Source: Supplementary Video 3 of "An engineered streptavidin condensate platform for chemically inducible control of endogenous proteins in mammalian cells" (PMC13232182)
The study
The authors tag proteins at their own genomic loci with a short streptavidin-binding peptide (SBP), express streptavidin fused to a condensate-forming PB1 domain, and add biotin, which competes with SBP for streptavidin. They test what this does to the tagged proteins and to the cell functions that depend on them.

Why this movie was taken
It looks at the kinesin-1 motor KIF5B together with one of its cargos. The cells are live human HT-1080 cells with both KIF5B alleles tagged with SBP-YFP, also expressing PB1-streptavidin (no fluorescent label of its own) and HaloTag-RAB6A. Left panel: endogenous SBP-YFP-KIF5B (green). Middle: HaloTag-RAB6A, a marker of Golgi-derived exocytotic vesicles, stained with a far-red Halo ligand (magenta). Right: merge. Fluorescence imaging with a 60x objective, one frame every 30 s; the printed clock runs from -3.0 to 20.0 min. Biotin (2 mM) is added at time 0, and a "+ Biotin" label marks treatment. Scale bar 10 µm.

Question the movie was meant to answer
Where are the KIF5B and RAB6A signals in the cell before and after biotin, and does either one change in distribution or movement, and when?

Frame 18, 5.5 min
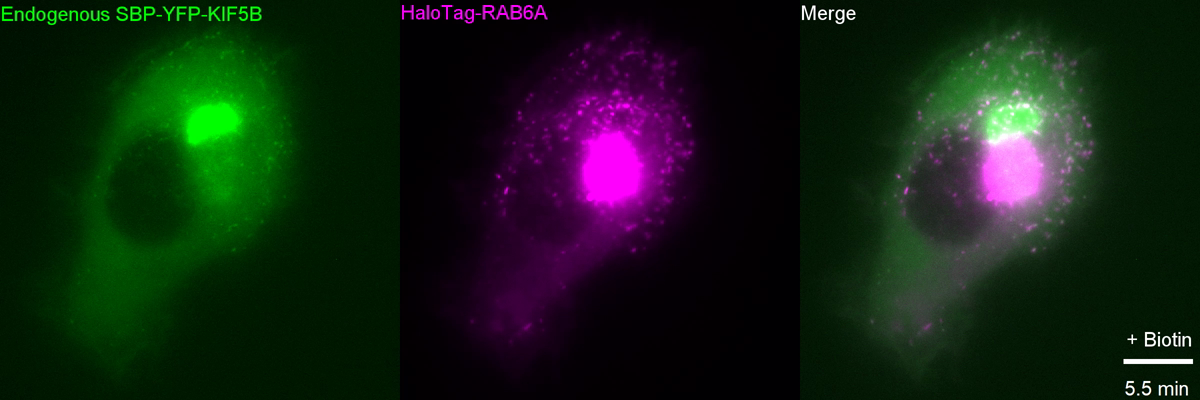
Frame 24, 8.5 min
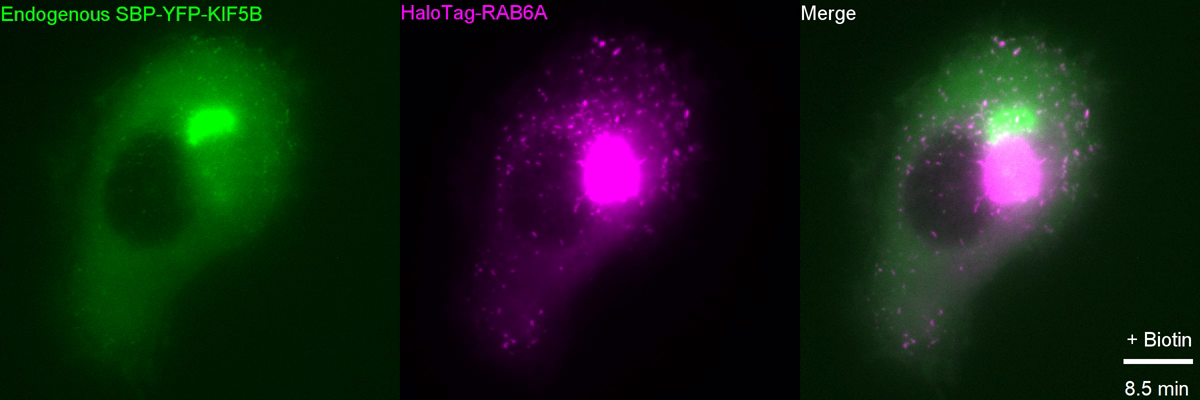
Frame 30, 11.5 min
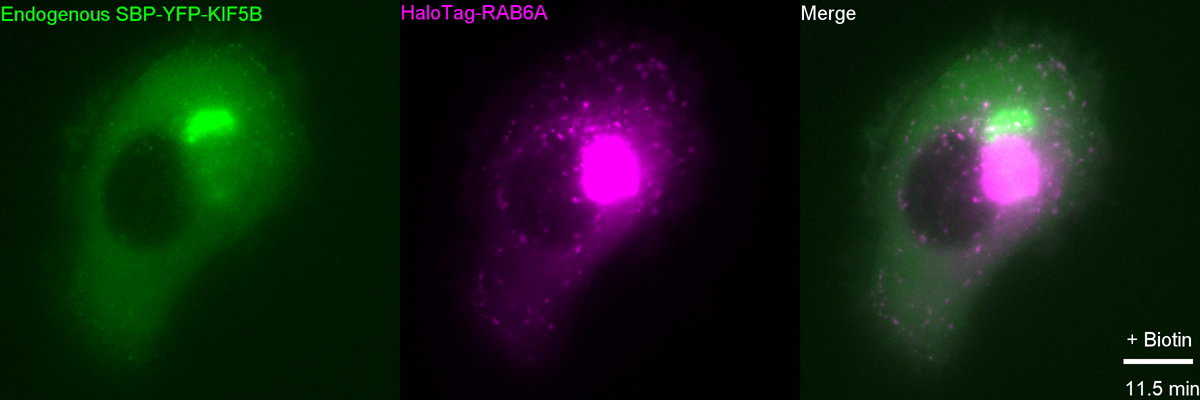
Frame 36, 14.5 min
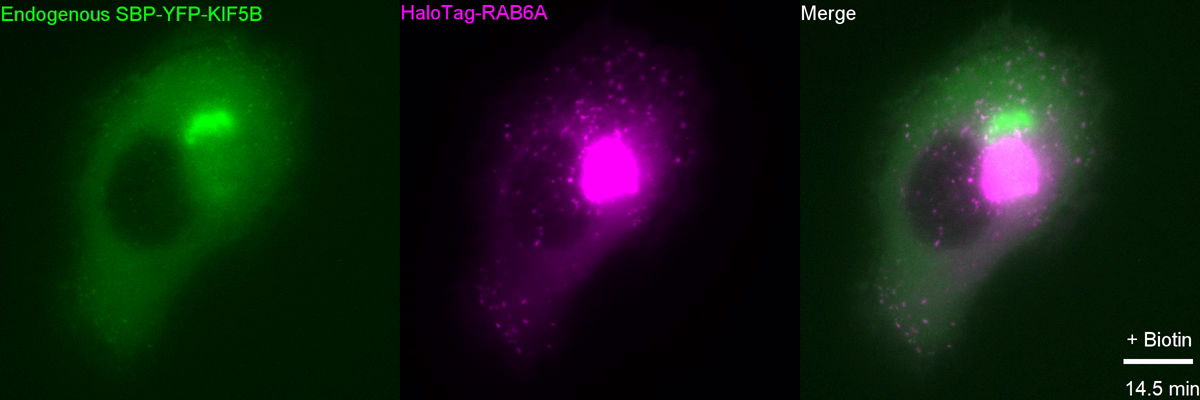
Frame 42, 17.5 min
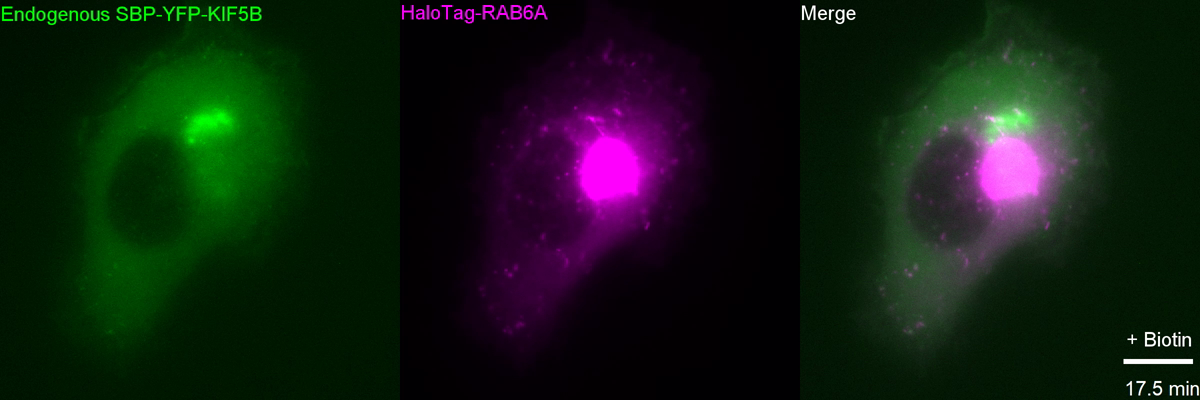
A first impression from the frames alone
Carrier response is transient although KIF5B stays released. The notes count about 165 to 170 carriers from 5.5 to 8.5 min, falling to about 70 by 17.5 to 20 min, while most KIF5B remains cytoplasmic. An overshoot suggests a backlog being cleared, the Golgi membrane supply running down, or freed motor returning to autoinhibition. Each predicts a different result in a second capture and release cycle. Late focus drift could account for part of the fall.

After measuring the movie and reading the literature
Freed kinesin releases a passing vesicle burst
In the one cell filmed, freeing trapped kinesin-1 filled the cell with Golgi-derived vesicles for about ten minutes and then their number fell although the motor stayed free, but more than half of the apparent drop by the end could be blur and fading.

What cannot be tested comes first: this is one cell in one RAB6A movie, with no late uncaptured control, no fusion reporter and no depth stack. The cause of the fall is therefore inference.

Kinesin-1 carries RAB6A vesicles from the Golgi outwards. Here it is locked in a condensate and then freed by biotin. Vesicle spots rise from 26 per frame to about 130 between 5 and 10 min and fall to 100 at 13-15.5 min and 73 at 17.5-20 min. Freed KIF5B remains in the cytoplasm and its condensate keeps emptying.

To ask how much of the fall is optical, I blurred and dimmed the peak frames to match each later window. At 10.5-12.5 min this explains everything. At 13-15.5 min it predicts 127 spots where 100 are seen; at 17.5-20 min, 97 where 73 are seen. So about 58% of the final loss may be optical, and a moderate fall remains. It does not remain in the tail, and it weakens if vesicles faded by 25-30% rather than by the measured 7-13%; the vesicles do dim more than the diffuse signal.

The pattern suits a pulse leaving the Golgi. Spots near the Golgi fall while the distant tail fills, so the tail's share doubles from 0.21 to 0.41 by 15 min, then slips. The clipped Golgi area shrinks as the burst leaves. At equal RAB6A brightness, surviving vesicles hold the same KIF5B relative to cytoplasm from 3.5 to 20 min. That speaks against the motor leaving them, not against failure to load new vesicles or to walk. Backlog and supply exhaustion are not separated. Knockout cells that secrete normally by fusing vesicles near the Golgi argue against a large backlog.

The source paper holds half of the finding. Fig. 2k shows, in 10 cells, about 105 peripheral vesicles at 7.5 min against 55-70 in uncaptured cells (read by eye), an overshoot the authors neither discuss nor mark as tested. They counted at no later time, and Fig. 2j stops at 8 min. The supplement shows no RAB6A figure.

The nearest known result is the passing wave of RAB6 carriers after biotin-synchronised cargo release (PMC6605799). Synchronising the motor instead is the new part, and the decline rests on one cell. Nine searches found no report of it. Counting the existing ten cells at 20-30 min in sharp focus, beside uncaptured cells, would settle whether the fall is general; varying capture time would test the backlog.

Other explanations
1. Blur plus fading: explains about 58% of the final loss, all of it in the tail and all at 10.5-12.5 min. As the whole cause, about 25%. Against: a 24-27 spot excess beyond measured blur and dimming at 13-20 min; for: excess weakens with 25-30% dimming.
2. Motor leaving carriers or autoinhibited on them: about 10%. At matched RAB6A contrast 25-45, carrier KIF5B relative to cytoplasm is 0.11, 0.11, 0.12, 0.13, 0.10, 0.11 from 3.5 to 20 min, zero before. Absolute carrier KIF5B contrast does fall (6.6 to 4.6 in that class), and over all carriers from 5.0 to about 3, as blur, fading and dimmer carriers would also give. Surviving carriers only; poor loading of new ones, or motor bound but inactive, is untested.
3. Golgi supply falling below normal output: about 15%. Dimmer late carriers fit; Golgi area partly recovers (2984 px at 7.5 min), then slips to about 2600. Clipping prevents a decision, and it overlaps with the backlog.
4. Photodamage or biotin effect: about 5%. Biotin has no effect at 7.5 min in uncaptured cells; 20 min is uncontrolled.

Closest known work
Nearest: PMC6605799 (opened in passages). Biotin-synchronised cargo passes the Golgi, leaves in RAB6 carriers and is mostly secreted by about 35 min: the same kind of passing wave. Different: there cargo is synchronised; here the endogenous motor is.
PMC13232182 (source, opened): same cell, overshoot at one time; no decline.
PMC7710357 (opened in passages): KIF5B knockout cuts Rab6 vesicle runs, re-expression restores them; chronic, no acute release in the passages read.
PMC6542540 (opened in passages): biotin reverses streptavidin-SBP motor recruitment; lysosomes return to normal in 20-30 min. Different organelle, artificial motors.
PMC8353518 (opened): only reference-list matches; nothing comparable seen.
PMC5665954, PMC10041652: search abstracts only.
Left as new: the fall of carrier number after acute motor release with motor still free, in one cell.

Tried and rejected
Carrier tracking: not attempted, frames 30 s apart. Golgi content as supply: clipped. Golgi edge gradient as focus measure: clipped. KIF5B puncta also fall, 79 to 40: compatible with motor loss but equally with blur, fading and carrier loss, so undecided. My late peripheral count (42) lies below the paper's manual controls (55-70), but methods differ, so no undershoot is claimed. My earlier statement that the fall up to 15 min occurs at unchanged spot width was too strong: width varies, and the 10.5-12.5 min fall is explained by blur.

